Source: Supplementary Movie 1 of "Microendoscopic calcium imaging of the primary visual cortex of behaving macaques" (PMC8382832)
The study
The authors inject an AAV carrying the calcium indicator GCaMP6s (CaMKIIα promoter) into the primary visual cortex (V1) of Japanese macaques, implant a 1 mm prism lens and image with a head-mounted miniature one-photon microscope.

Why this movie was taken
It is a clip of a representative session from the right V1 of awake, head-fixed Monkey U. In the task, the monkey fixates a central point while a Gabor patch (six orientations) appears in the periphery for 300 ms; trials are about 4 s apart. GCaMP6s brightens when calcium rises. After a title card, the left panel shows the spatially filtered recording and the right panel Delta F/F0 (fluorescence change relative to baseline). The small inset at the top is not explained; it may show the stimulus screen. Acquired at 6–10 fps, played at 4x speed. The lens observation plane is about 1 mm × 1 mm; no scale bar or clock is seen in the frames supplied.

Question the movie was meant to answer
Does fluorescence change in the imaged tissue during the task, and if so, where in the field, when, and at what spatial scale?

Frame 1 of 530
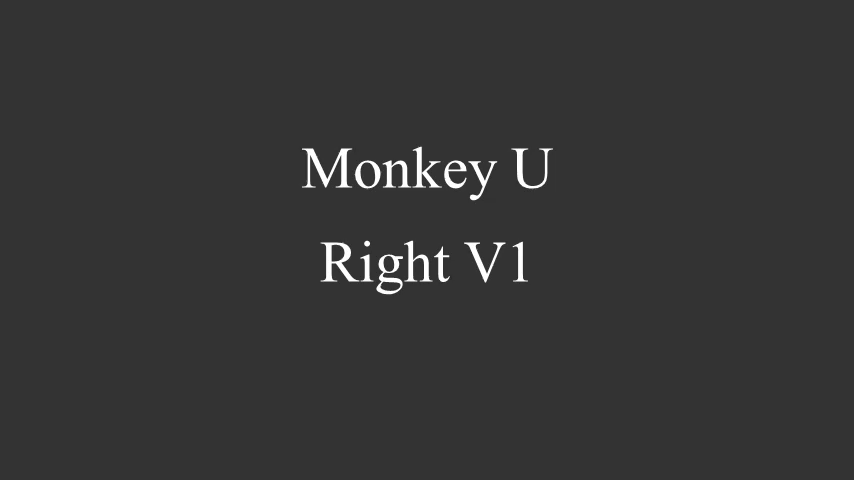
The system is a patch of primary visual cortex in an awake Japanese macaque. Right V1 receives input, via the thalamus, from the left half of the visual field. Its neurons respond to small regions of that field, and many prefer edges of one orientation. In macaques, neurons with similar preferences are known to cluster in columns a few hundred micrometres or less across, so the roughly 1 mm plane could span several; the prism gives a side-on view into the tissue.

The CaMKIIα promoter favours expression of GCaMP6s in excitatory neurons. When these fire, calcium enters through voltage-gated channels and binds the indicator, which brightens within a few hundred milliseconds and fades over a second or more. Fluorescence therefore reports spiking indirectly and smears it in time, and one-photon imaging mixes cell bodies with surrounding dendrites and axons. A 300 ms Gabor should drive a transient only where receptive fields and orientation preferences match it; the experiment asks whether such changes occur, and whether they are confined to cells or spread across the field.

The cortex is not yet visible: this frame is a title card naming Monkey U and right V1, so it says nothing about baseline or evoked activity.

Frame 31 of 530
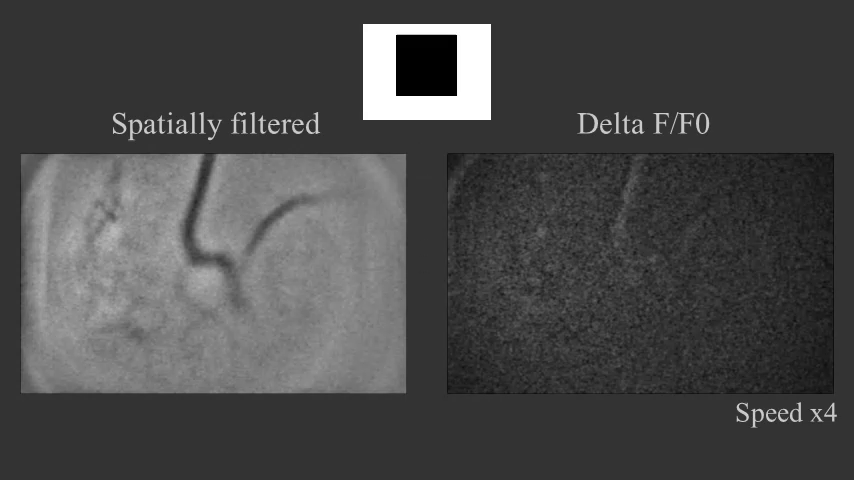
The cortex is now in view and seems close to baseline: Delta F/F0 is low and grainy across the plane, with no clear cell-sized or column-sized patch standing out. One frame cannot show whether a response is rising or fading, and the plain dark square in the inset shows no recognisable Gabor, so this may be a gap between stimuli.

Blood vessels run through the labelled tissue as a thick, sharply bending trunk and a thinner curved branch. They look dark probably because haemoglobin absorbs light and blood carries no GCaMP6s. The tissue on one side of the trunk is mottled, with brighter patches that could be expressing cells or neuropil, but static brightness also reflects expression and focus, so it is not evidence of firing.

The clearest Delta F/F0 feature is a faint streak along the trunk. Because blood carries no indicator, a vessel looks paler than its own baseline when the labelled tissue around it is dimmer than average. A quiet cortex could therefore produce this streak, as could slight movement or a change in vessel calibre; neuronal calcium inside the vessel could not.

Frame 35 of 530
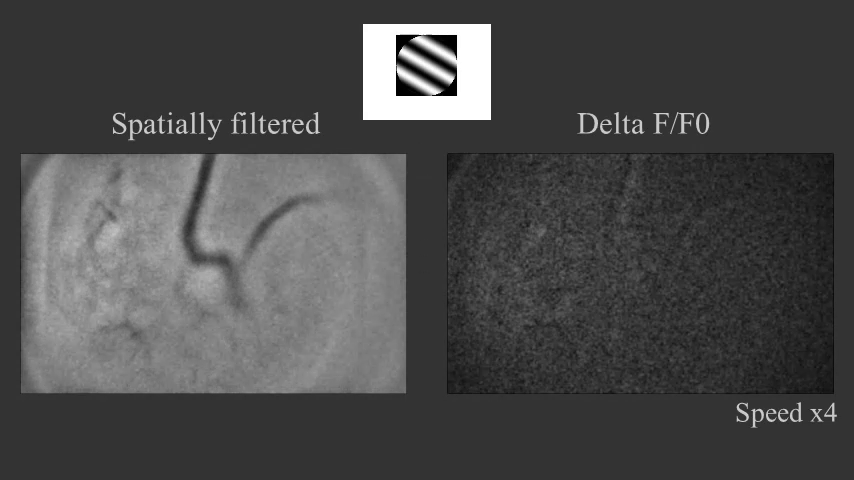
The cortex has probably just received its visual drive, but the excitatory neurons show no clear calcium response yet. An obliquely striped, Gabor-like grating replaces the dark square only in this latest frame, which supports reading the inset as the stimulus display and the earlier blank as a gap between stimuli.

Delta F/F0 stays low and grainy, as expected this early. In macaque V1, spikes typically begin about 40–60 ms after a stimulus appears, but calcium must then build up and bind GCaMP6s, so fluorescence peaks hundreds of milliseconds later. Neurons could already be firing unseen, or this grating may not suit their receptive fields or preferred orientation.

What little activity there is began before the grating. One faint, small spot in the mottled tissue was already present during the blank, and a weak glow toward the lens margin, including a spot about 120 micrometres from it, rose over the preceding 0.4 seconds. This could be ongoing firing, although the tissue also shifts sideways by about a micrometre. The streak along the trunk fades slightly as that glow rises.

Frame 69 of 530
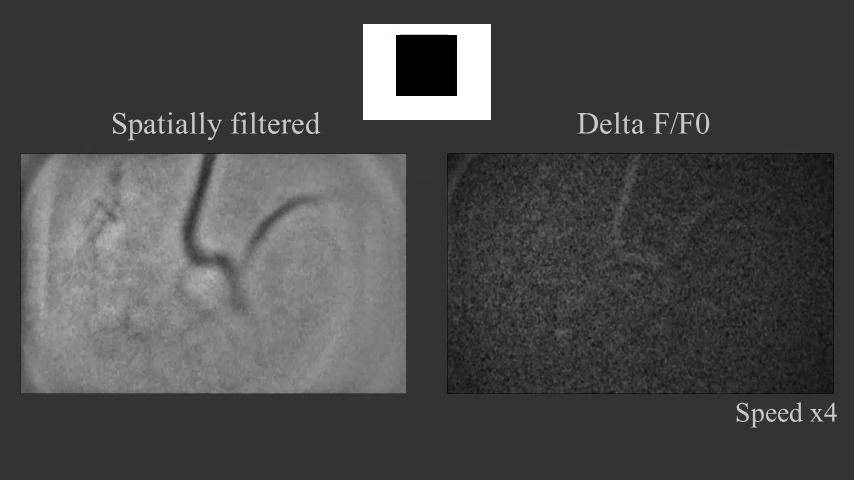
The excitatory neurons give no clear, field-wide calcium response to this grating. Delta F/F0 stays low after the Gabor disappears, over what should be several seconds, long enough for a GCaMP6s transient to rise and decay. This orientation or position may drive the labelled cells poorly, or their response may be too small for one-photon imaging to lift above background.

Activity, if present, is local. The weak glow near the lens margin, which began before the grating, fades within about a second. The faint spot in the mottled tissue outlasts the grating and is almost gone now, while a second, roughly cell-sized spot appears farther down on the same side and persists faintly. These could be single neurons or small clumps of neuropil firing spontaneously or after the stimulus; one trial cannot tell.

The vessel signal has strengthened and now traces the trunk, its bend and faintly the branch, while the labelled tissue is at its dimmest so far. Non-fluorescent blood stands out less when the tissue around it emits less light, so falling activity may explain both this streak and the softer contrast of the mottled patches.

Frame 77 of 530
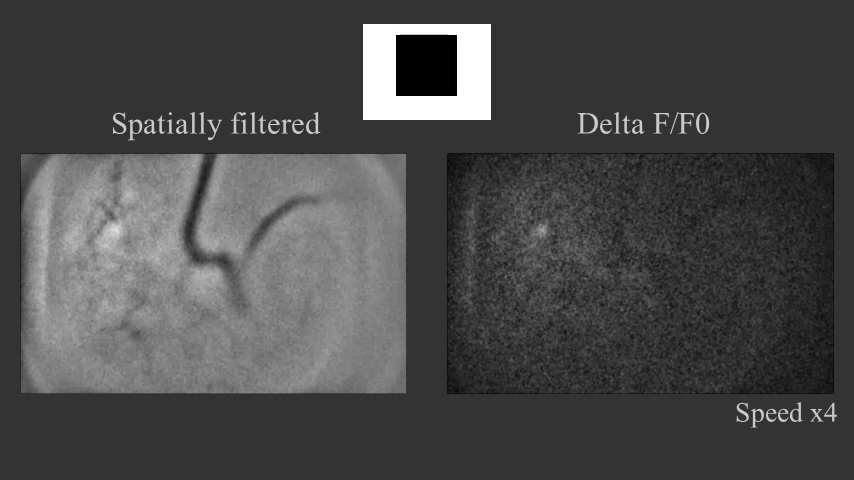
A small group of labelled excitatory neurons now gives the first convincing candidate visual response. A new grating with horizontal stripes appears and goes. One compact spot in the mottled tissue, barely above the grain beforehand, brightens from about 0.3 seconds after onset and peaks at about 0.7 seconds, just after the grating disappears. This lag suits GCaMP6s accumulating calcium after a brief burst of spikes.

The spot is a few tens of micrometres across, so one blurred cell body or a tight cluster. A weaker halo rises with it, probably from neighbouring cells, neuropil and scattered light. The tissue beyond the trunk barely changes, but the display holds the average brightness of the field almost constant, so a uniform rise would be hidden. The earlier oblique grating evoked nothing comparable, so these cells may prefer horizontal edges, though one trial cannot show tuning.

The trunk darkens and the mottled tissue gains contrast without the vessel visibly shifting or widening. Labelled tissue brightening around non-fluorescent blood would do this, so the halo is better explained by a real rise in fluorescence than by movement or refocusing. A bright stripe along the lens margin rises in step and is probably light from the same rise reaching the lens edge.

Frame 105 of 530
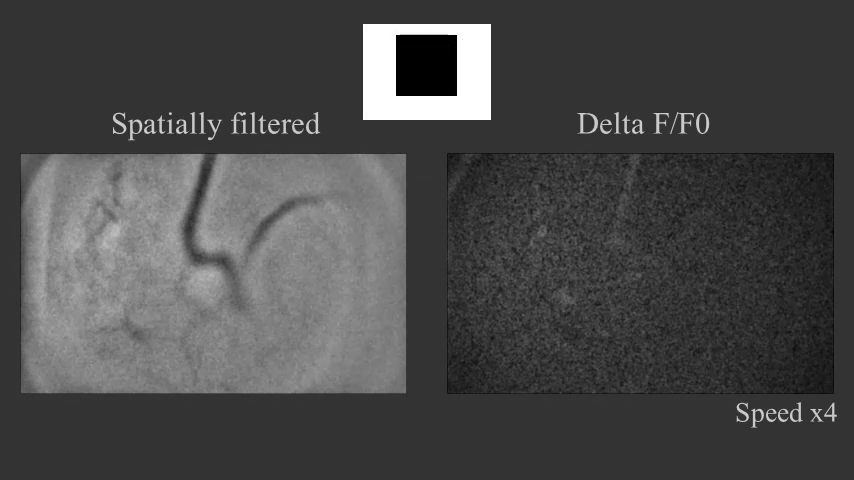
The excitatory neurons fall back toward baseline over roughly three seconds of blank screen, but not as one smooth GCaMP6s decay. The compact spot and its halo first dim together, each losing half its rise in about 0.4 to 0.5 seconds, as the vessel streak returns. This is brisk but plausible for the indicator: reported decay rates of GCaMP6-type sensors, 1–5 per second at 20 °C, correspond to half-times of about 0.14–0.7 seconds (PMC5138832). The shared time course suggests that spot and halo are one population response, blurred by neuropil and scattered light.

About two seconds after the grating began, the spot brightens again with no grating shown, together with a weaker halo and a glow toward the lens margin, then fades to a faint remnant. Renewed spiking is likely, perhaps spontaneous or around an eye movement, so this site is not active only during visual responses.

A second small spot stands out deeper in the mottled tissue in this last moment, about 180 micrometres from the first. It has lasted only one or two frames, about a quarter of a second, so it could be noise or a slight tissue shift as easily as a cell.

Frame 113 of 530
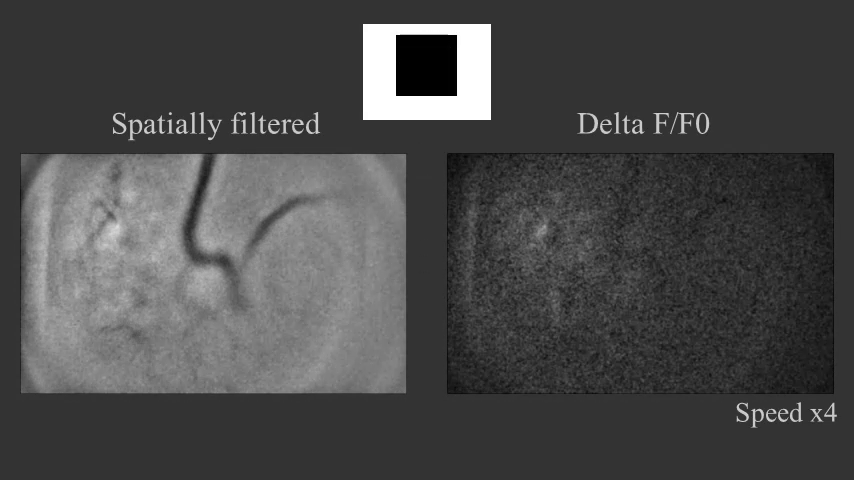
The labelled excitatory neurons near the compact spot give a second candidate visual response, which strengthens the case that this site is visually driven. A grating tilted roughly 30 degrees from horizontal, the mirror image of the first oblique one, comes and goes. The spot, faint beforehand, brightens while the grating is on and stays bright afterward, about 0.5 to 0.75 seconds from onset, as expected when GCaMP6s lags a short burst of spikes.

A broad halo, perhaps a few hundred micrometres wide, grows around it, while tissue beyond the trunk stays dim. Many neighbouring cells and their neuropil may be responding together, with scattered light blurring them. If so, the site accepts at least two nearby orientations, as a broadly tuned or mixed population would.

The vessel streak fades and the lens-margin stripe returns in step with the halo, as in the horizontal trial. The trunk again loses light relative to the tissue around it, which fits a brightening of labelled tissue; a change in overall light collection is harder to exclude than movement. A faint elongated streak deeper in the mottled tissue could be a neuronal process or a small cluster blurred along it.

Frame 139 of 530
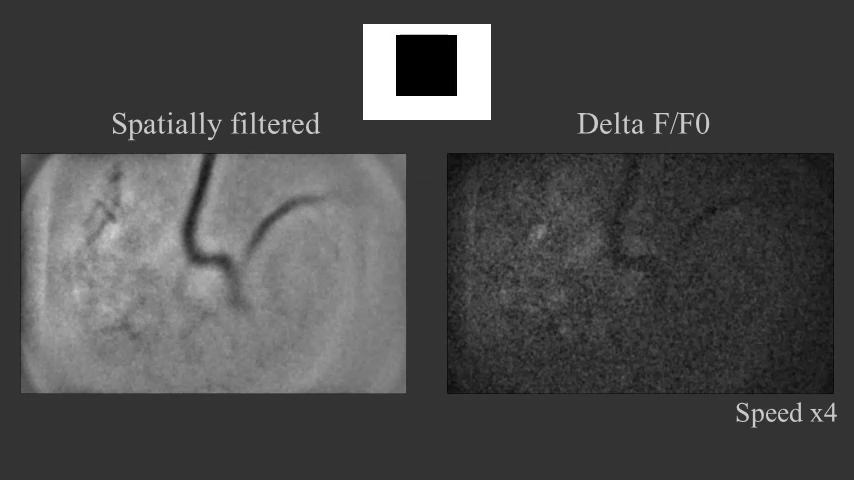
The labelled excitatory neurons probably give their most widespread visual response so far, this time to a steeper oblique grating. The previous halo and compact spot fade together, each halving in about half a second. Delta F/F0 then rises again to a peak about 0.6 seconds after the new onset, suiting GCaMP6s. The compact spot brightens a third time, though less than before, joined by several blurred patches tens of micrometres wide, spread over several hundred micrometres. One lies across the trunk, in the crook of its bend, so activity is not confined to the mottled side.

These patches could be separate cell clusters and neuropil driven by the same stimulus. The compact site's repeated responses suggest broad or mixed tuning, though general visual drive or arousal could contribute.

Another cell-sized spot, about 180 micrometres from the compact site, behaves differently. It switches on within half a second during the blank, nearly a second before the grating, and dims through the stimulus, so it is probably one cell or tight cluster firing spontaneously.

The trunk and branch now appear dark, probably because unlabelled blood does not brighten with the tissue.

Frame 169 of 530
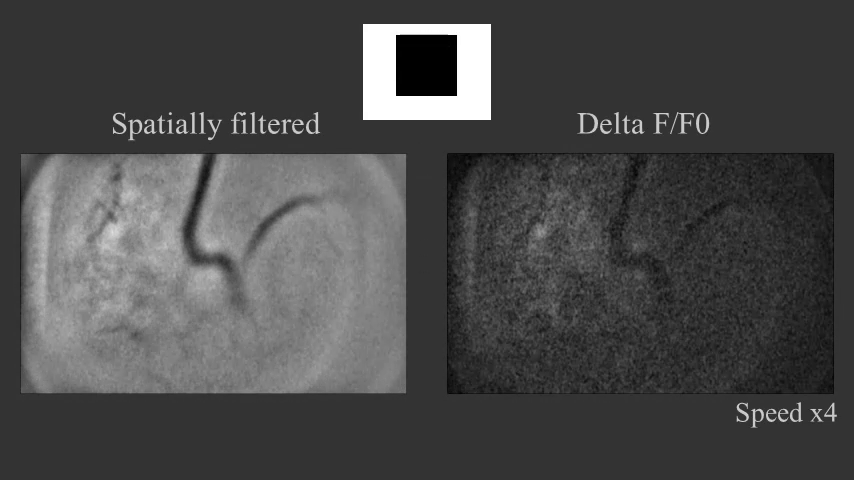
The labelled excitatory neurons fall back to near baseline and then respond again, now to a vertical grating. Halo and compact spot collapse together within about a second, leaving the spot as a faint remnant through the blank. For the first quarter second of the grating, the compact site is still quiet. It then climbs while the grating is on and peaks about 0.7 seconds from onset, just after it has gone, with a halo several hundred micrometres wide, a delay that suits GCaMP6s.

A second spot, about 120 micrometres from the compact site, had already brightened two frames before the grating, so that cell or cluster was probably active spontaneously.

The compact site has now brightened after horizontal, two oblique and vertical gratings. This argues against sharp orientation tuning there; mixed cells blurred together, broad visual drive or arousal are more likely. The patch in the crook of the trunk brightens too, at least as much as after the steep oblique grating, so the far side of the vessel shares the response.

The vessels turn their darkest so far as the tissue turns its brightest, without the trunk shifting or widening visibly. An evoked blood-volume rise typically takes longer, so brightening of labelled tissue around unlabelled blood is the likelier cause.

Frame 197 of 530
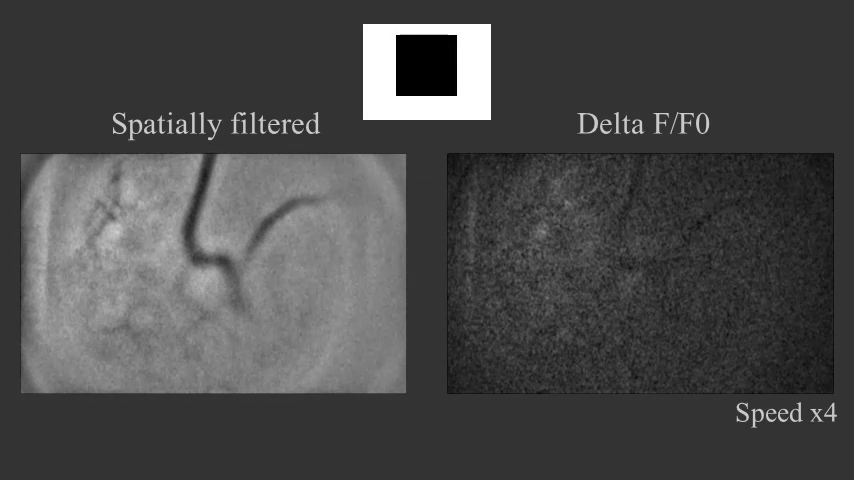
The labelled excitatory neurons complete another decay and then respond to a steep oblique grating tilted opposite to the earlier one. Over about 1.5 seconds the compact spot, the halo, the dark vessel pattern and the lens-margin stripe fade in parallel, halving in roughly 0.6 to 0.75 seconds. That is slower than after earlier gratings, so the strong response to the vertical grating probably involved longer firing. The shared decay again suggests one population signal. The vessel streak returns as the tissue dims.

While the grating is on, the spot begins to rise late. It brightens within roughly 0.7 seconds, after the grating has gone, and a smaller spot becomes distinct about 100 micrometres away, perhaps a neighbouring cell or cluster that this stimulus drives better. A faint patch also appears in the crook of the trunk.

The halo is weaker than after the vertical grating, and so are the vessel darkening and margin stripe, as expected if all three report the same tissue brightening. The smaller response could reflect orientation or trial variability. The compact site again looks broadly responsive.

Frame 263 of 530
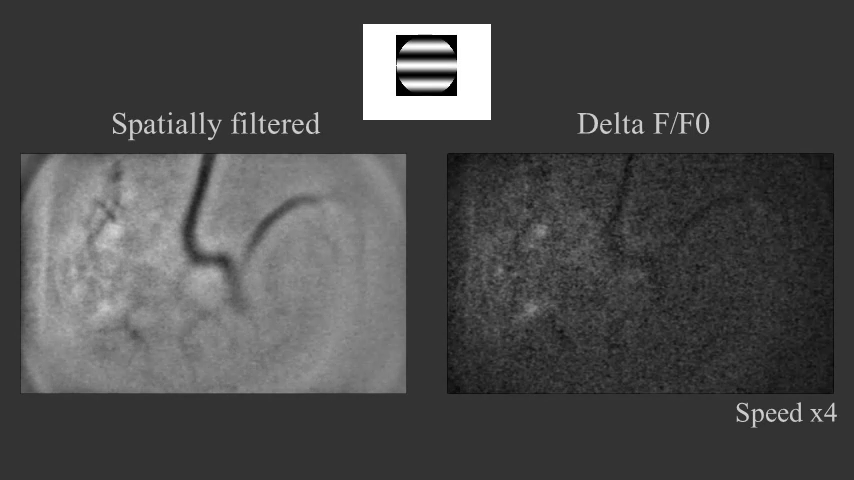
The excitatory neurons respond to two more gratings here, with a large burst of a different local group between them. After the steep grating the compact site stays raised for over half a second, and a spot about 130 micrometres away joins late and lingers for roughly two seconds, probably a separate cell or cluster. A shallow oblique grating, tilted like the first of the clip, then evokes a modest rise at the compact site, peaking about 0.6 seconds from onset with only a weak, brief halo.

During the blank that follows, the cell-sized spot switches on about 0.5 seconds after the grating has gone and stays bright for over three seconds. Other spots roughly 120 micrometres from the compact site start next, and within about 1.5 seconds a curved patch nearer the lens margin, some 200 micrometres from it, becomes the brightest signal so far. The inset stays blank, so this is probably spontaneous or eye-movement-related firing in several cells and their neuropil. The tissue shifts sideways by 1 to 2 micrometres meanwhile, enough to edge the vessels but not to create the patch.

The patch is already fading as a horizontal grating comes on. The compact site, faint just before, then climbs with a halo, so a visual response is probably beginning there.

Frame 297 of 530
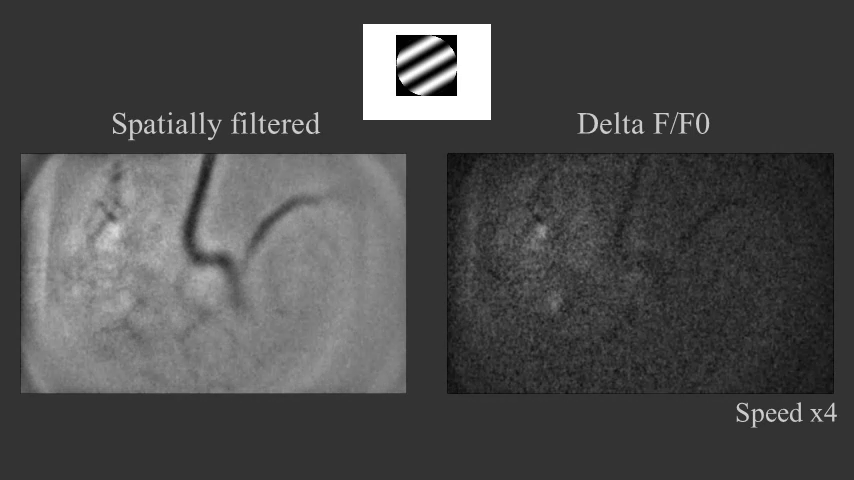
The excitatory neurons complete a clear response to the horizontal grating. The compact site keeps rising after the grating disappears and peaks about 0.9 seconds from onset, about as strongly as after the first horizontal grating, so that response repeats. It then halves within about 0.3 seconds, and the halo is gone by 1.4 seconds, which is fast, so the driven firing was probably brief. The curved patch, already fading when the grating began, takes about two seconds from its peak to disappear, as calcium clears from those cells.

The compact site flickers through the blank, then brightens with a halo about 0.8 seconds before the roughly 30-degree oblique grating. This early step could be spontaneous firing, an eye movement or anticipation of the trial. It holds steady for the first frames of the grating, then rises again about 0.4 seconds after onset, at the delay of earlier visual responses, so visual drive probably adds to activity already under way.

A second spot about 180 micrometres away flashes for only about three frames, too briefly to be sure it is a cell. The vessels darken again as the tissue brightens around them.

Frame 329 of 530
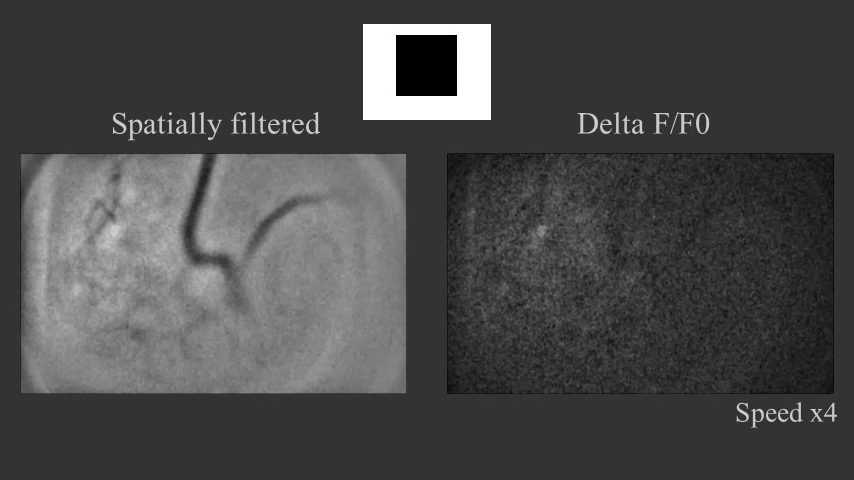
The labelled excitatory neurons give their largest response so far, to the 30-degree oblique grating, and then begin another. Compact site and halo reach their highest values 0.7 to 1 second after onset, among patches spread over several hundred micrometres, while trunk and branch turn as dark as after the vertical grating. The signal then decays in two steps. As the first peak fades, the side nearest the lens margin brightens for over half a second, and the compact site rises again slightly about two seconds after the grating began, with no new stimulus. A slow GCaMP6s tail with renewed spiking could explain this. Vessel darkening and margin stripe recover slowly over the same period, so they still follow the tissue signal.

The cortex is near baseline when a steep oblique grating appears. The cell-sized spot, about 180 micrometres from the compact site, had switched on two frames earlier, so that stimulus did not drive it. Within about 0.6 seconds the compact site and a broad halo brighten, and the vessels darken as in earlier steep-oblique trials. This quiet start makes a visual response more convincing than in the previous trial and again suggests broad or mixed tuning.

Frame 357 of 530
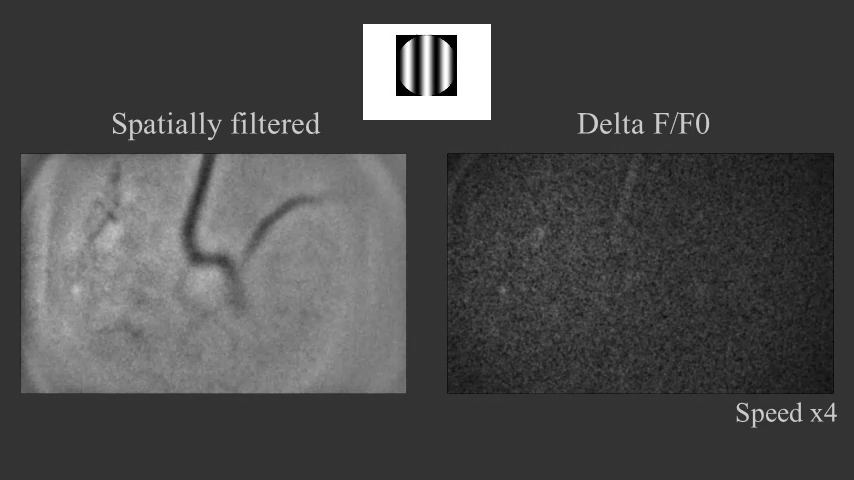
The labelled excitatory neurons lose their broad response to the steep oblique grating, while small, separate sites stay active through the blank. The compact site and halo fall together, halving in about 0.3 to 0.4 seconds and nearing baseline after about a second, just as the vessel streak and a faint arc at the lens rim return. The matched timing suggests that both belong to one brief population response.

Other sites vary independently. The cell-sized spot about 180 micrometres from the compact site dims at first, then brightens again about a second after the response and persists for most of the blank. It matches a bright point in the filtered recording, so it is probably a strongly labelled cell or cluster firing spontaneously, though focus drift could affect it. A patch deeper in the mottled tissue glows for about half a second early on and faintly again later; it is too short-lived to identify.

A vertical grating has just appeared in this last frame. The compact site is still within its range during the blank, so no response can be judged yet.

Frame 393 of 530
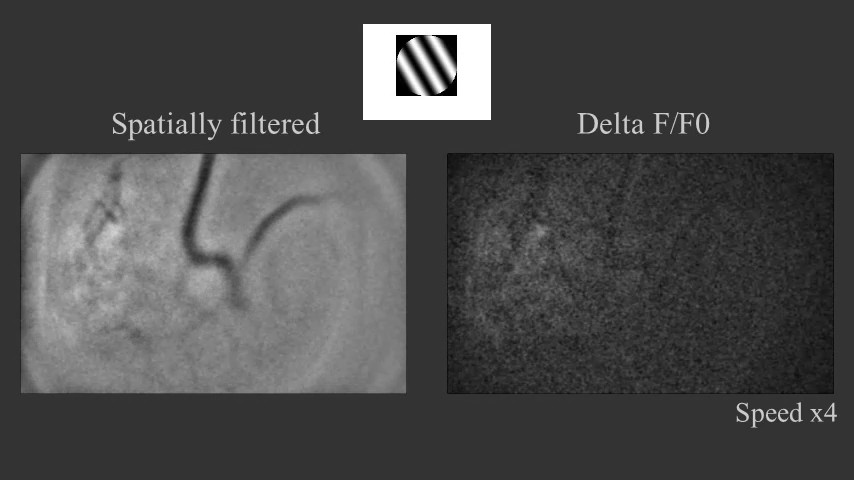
The labelled excitatory neurons give little response to this vertical grating, then become active in a local group during the blank. The compact site climbs slowly and weakly, reaching its modest peak more than a second after onset, with little halo and almost no vessel darkening, so the strong signal after the earlier vertical grating was not repeated. Trial-to-trial changes in cortical state, gaze or tissue position matter here, and orientation alone does not set the response.

Roughly 2.5 seconds after the grating began, several small spots and a diffuse glow appear beside and below the compact site, near the earlier curved patch. This probably reflects spontaneous or eye-movement-related firing in several cells and their neuropil. The glow largely fades within about 0.8 seconds. The trunk shows paired bright and dark edges, meaning the tissue has moved sideways by 1 to 2 micrometres. This is far smaller than the patch, but the animal may have moved.

A steep oblique grating has now been on for about half a second, and the compact site and a halo have brightened since it appeared, while the vessel streak fades. The timing fits the delay of earlier visual responses, though some glow was left from the burst.

